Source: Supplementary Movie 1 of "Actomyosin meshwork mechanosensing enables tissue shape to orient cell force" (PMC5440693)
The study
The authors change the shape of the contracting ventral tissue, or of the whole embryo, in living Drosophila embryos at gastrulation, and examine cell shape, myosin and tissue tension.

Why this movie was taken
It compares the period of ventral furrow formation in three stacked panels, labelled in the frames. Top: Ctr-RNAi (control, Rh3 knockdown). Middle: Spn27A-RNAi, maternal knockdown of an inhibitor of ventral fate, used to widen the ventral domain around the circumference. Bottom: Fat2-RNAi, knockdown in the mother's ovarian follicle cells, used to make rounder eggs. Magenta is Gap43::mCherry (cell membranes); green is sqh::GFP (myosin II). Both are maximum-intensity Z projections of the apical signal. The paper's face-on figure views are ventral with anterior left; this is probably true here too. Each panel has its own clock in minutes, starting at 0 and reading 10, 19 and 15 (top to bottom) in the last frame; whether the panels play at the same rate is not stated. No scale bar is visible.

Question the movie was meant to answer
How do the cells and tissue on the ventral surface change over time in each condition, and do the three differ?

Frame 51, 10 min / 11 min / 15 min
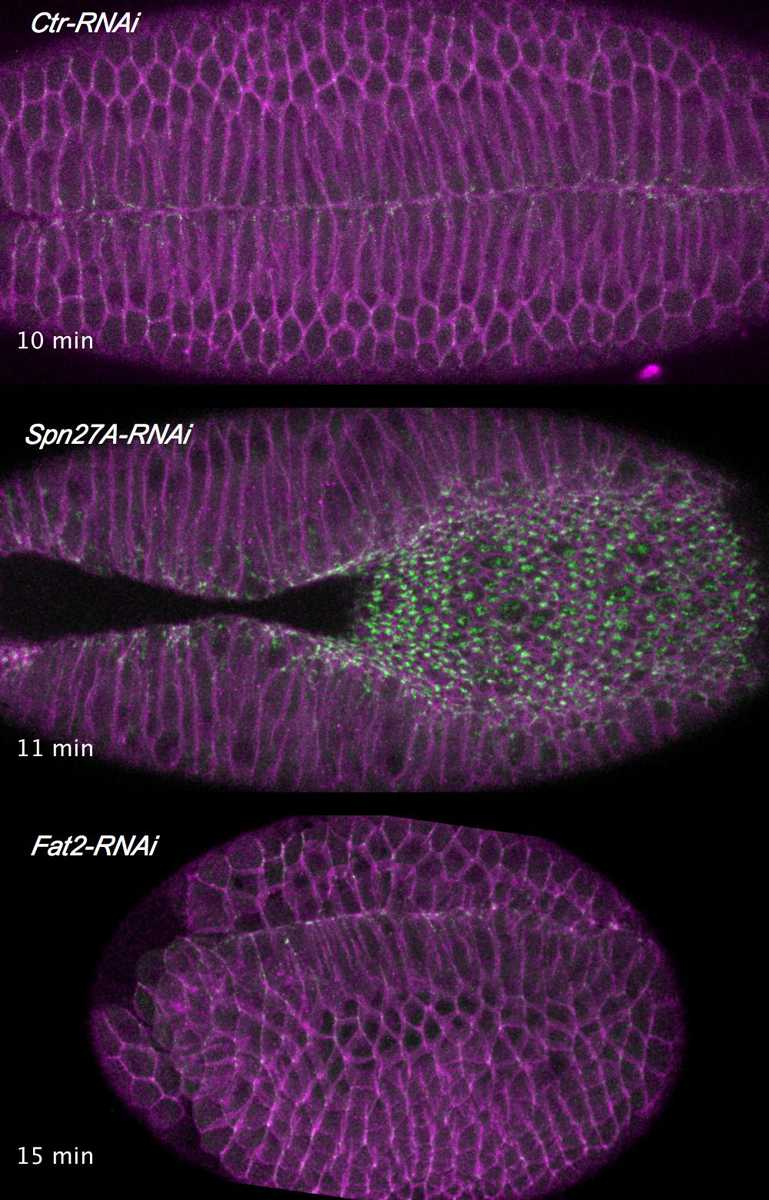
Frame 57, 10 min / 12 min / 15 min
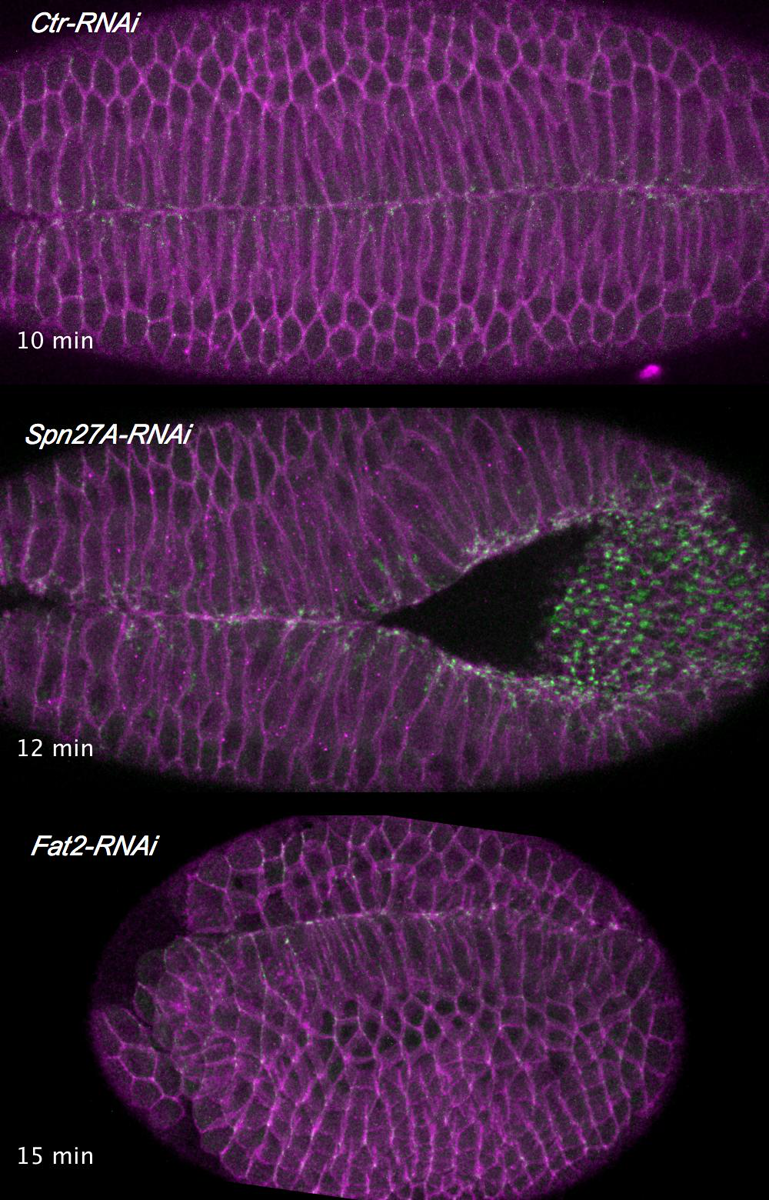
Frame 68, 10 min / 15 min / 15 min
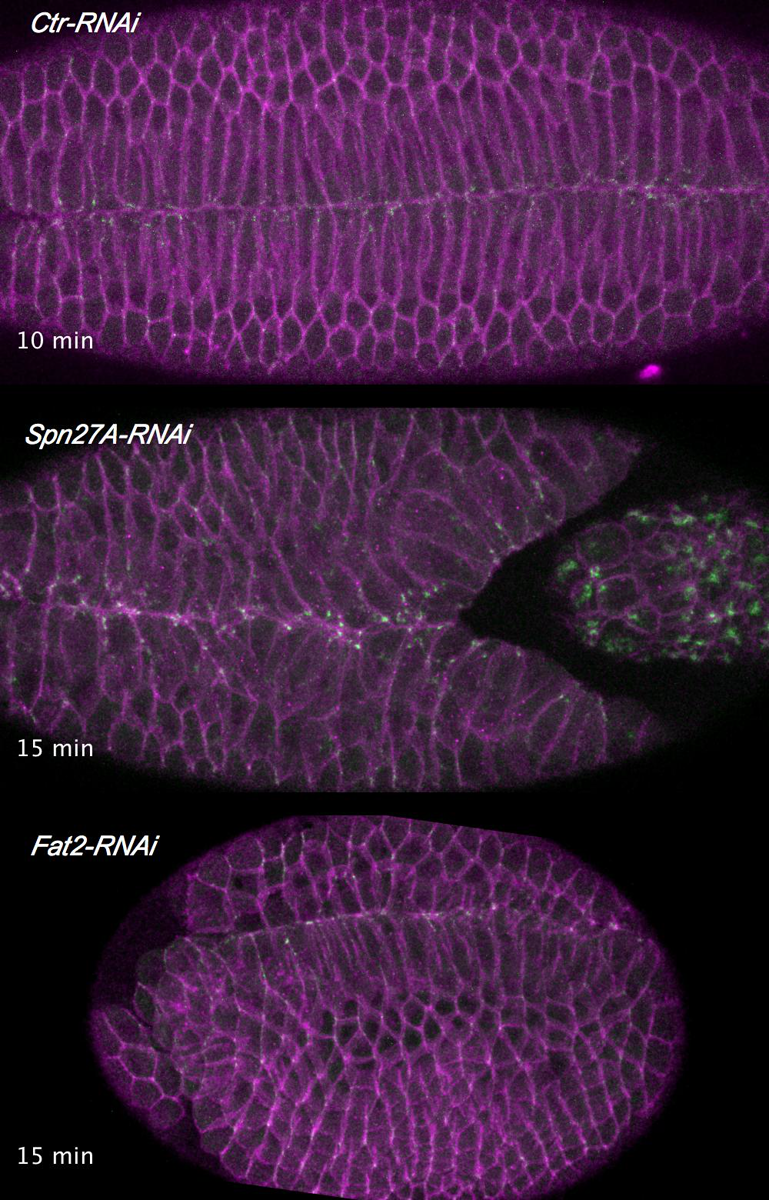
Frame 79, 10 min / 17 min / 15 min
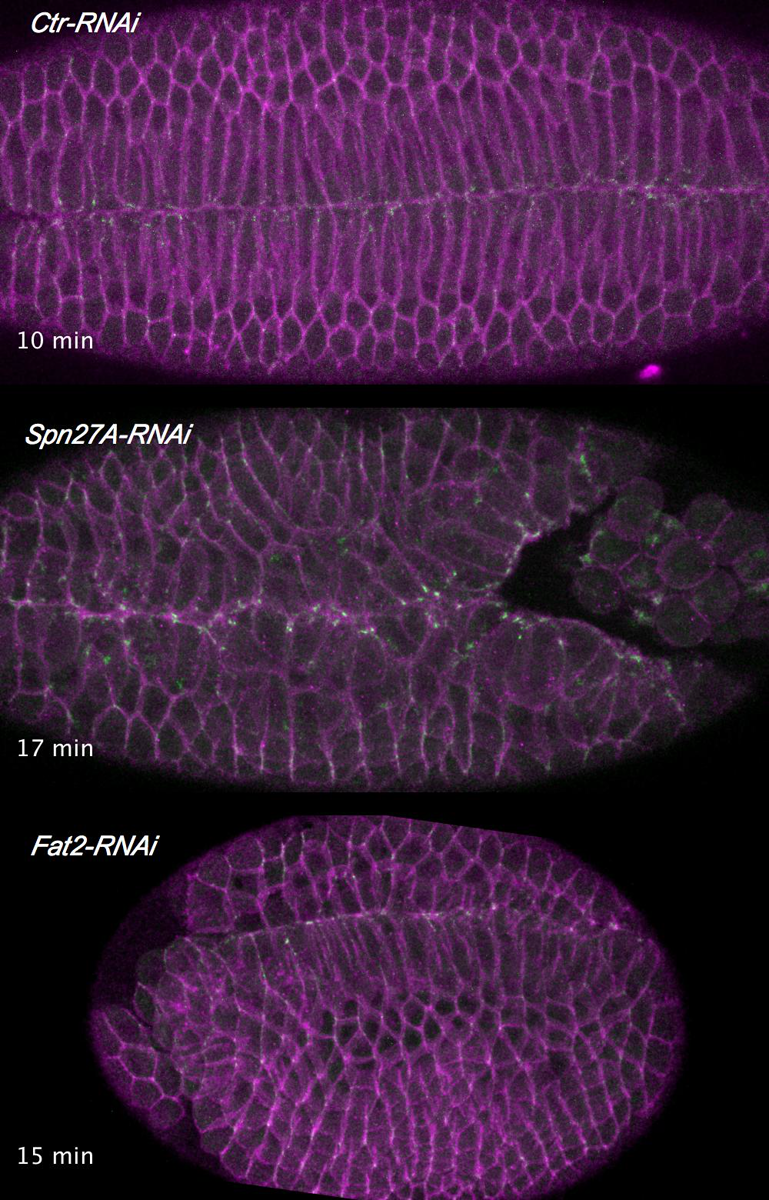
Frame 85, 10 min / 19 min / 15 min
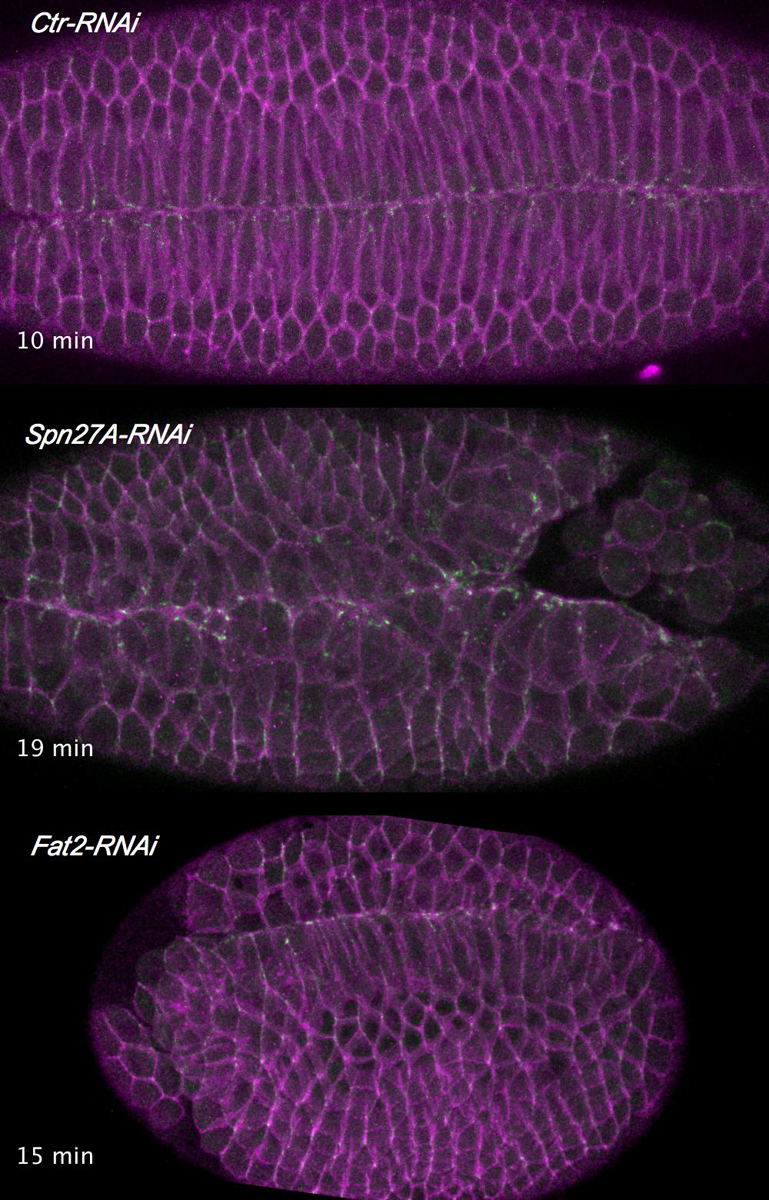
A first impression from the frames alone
Unfolded cells turn from a contractile sheet into a loose cluster of spheres with little medioapical myosin. Exposed cells on the pit side change from small apices with bright sqh::GFP clumps to large, smooth, overlapping round profiles with faint myosin, over about 4-5 min. Mitotic rounding fits, because mitotic entry is known to reverse apical constriction. The spheres also look separated, so an alternative the notes did not consider is mesodermal epithelial-to-mesenchymal transition running on schedule in cells that failed to internalise. Either way, the window for folding would be closed by a developmental timer, not by weak contractility. No cleavage is visible.

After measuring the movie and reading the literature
Cells left outside round up, some divide
In one fly embryo with too much ventral tissue, the last cells left outside at the rear lose their contractile myosin patches and become spheres, and two of about ten then show what looks like the start of cell division.

No movie here carries a DNA, junction or fate marker, so mitosis, cell identity and cause remain inferred.

In one Spn27A-RNAi embryo a patch of posterior-ventral tissue is still exposed when the rest has closed. At frames 57-63 its cells are an epithelial sheet with a bright myosin clump in each. From about frame 65 single cells swell, lose the clump and take smooth round outlines. At frame 85 about 8 of about 10 exposed cells are clearly round by eye. Bright myosin pixels in a fixed box fall from 0.196 to 0.018 between frames 65 and 85 while ectodermal myosin in the same panel stays level, which excludes bleaching. Magenta dims too, so depth contributes somewhat. Two cells were measured. A lost myosin as it grew; B gained myosin while swelling and lost it after, so myosin loss is not shown to lead the change.

The first reader saw no cleavage. Two of about 10 cells show cleavage-like myosin about 3 min after rounding: A with an arc between two lobes, B with an arc only. The others show none before the movie ends. Mitotic rounding is the best account (about 0.75 for the cluster), with EMT a possible contributor to the loose look. Pole cells look alike in Movie 10, but A and B had apical clumps when first followed. The cells may be mesoderm or posterior midgut, since Spn27A embryos keep a hkb terminal domain.

In Movie 2 a second Spn27A embryo shows enlargement and clump loss without loose spheres, and a single ring among several dozen cells that could be division or extrusion. A Fat2 embryo keeps clumps to 28 min, with a late partial decline.

A developmental timer closing the folding window is untested. I had argued that the mouth goes on closing during rounding; on checking, the apex moved about 55 px while neighbouring tissue drifted 32-50 px, so I withdraw it. Constriction had already stalled from about 7 min in the paper's plot.

The figures viewed and passages searched do not mention the event. It is expected biology: mesoderm divides soon after internalising, and division conflicts with invagination. The nearest phenotype opened is the Brd-mutant furrow, whose cells are pulled out before mitosis. What remains is one clear live example. A histone and E-cadherin movie of stage-matched Spn27A and Fat2 embryos, with and without string knockdown, would decide. Low interest.

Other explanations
Epithelial-to-mesenchymal transition or junction loss: contributor about 0.35, sole cause about 0.12. For: the cluster looks loose here and not in Movie 2 Spn27A; EMT precedes the first mesodermal mitosis in wild type; it would fit the about 8 of 10 cells without an arc. Against: does not explain the arcs in 2 cells. Junctions at this stage are not shown; Supplementary Fig. 3 shows normal junctions only at gastrulation onset.
Pole cells: about 0.05 for the cluster. For: Movie 10 pole cells are myosin-poor spheres, and the site is posterior. Against: A and B each had apical myosin clumps when first followed at frames 66-68, among clumped sheet cells; only these 2 were followed.
Depth or projection change alone: about 0.06. For: magenta dims too, profiles overlap, tissue drifts. Against: clear and clumped cells are neighbours in one frame; outlines bulge freely.
Cell death or extrusion: about 0.05; smooth equal outlines argue against it here, no marker. More open for the single ring in Movie 2.
Bleaching or display scaling: excluded.

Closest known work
Nearest opened: PMC5693868 (passages): in Brd mutants the furrow closes incompletely and cells 'appeared to be pulled out prior to mitosis'. Same: ventral cells exposed near the time of mitosis. Differs: genotype, and no rounding of exposed cells described in the passages read.
PMC7054018 (review, passages): tribbles and fruehstart permit invagination by repressing divisions that otherwise disrupt it. Same conflict of division and folding; there division is premature.
PMC4051702 (passages): wild-type mesoderm has a synchronous mitotic wave after invagination and EMT; severe twi alleles lose it. Fixed material.
PMC8896829 (passages): no divisions occur during normal furrow formation; consistent with division only late here.
PMC4359025 (abstract only): mitotic entry makes an isotropic cortex through Pbl/Ect2.
Recalled, not found by search and not opened: source-laboratory work (about 2020) on reversal of apical constriction at mitotic entry; it may already contain the principle.
Left as new: only a live example of clump loss and rounding in about 10 un-internalised Spn27A cells of one embryo, with cleavage-like arcs in 2.

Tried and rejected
Dropped after checking: my claim that the mouth keeps closing during rounding, since local drift accounts for most of the apex movement. Narrowed: 'almost every cell round by 77-81'; 'mesodermal'; 'spheres trace back' (2 cells only). Automatic cluster masks merged with ectoderm. Circle fits failed in four frames. Clump spacing (287, 489, 667, 577 px2 at frames 57, 61, 65, 69) is thresholded and falls partly because clumps vanish, so it is not an apex measurement. Bleaching rejected; no repeated frames in this panel. Nine searches found no direct match.

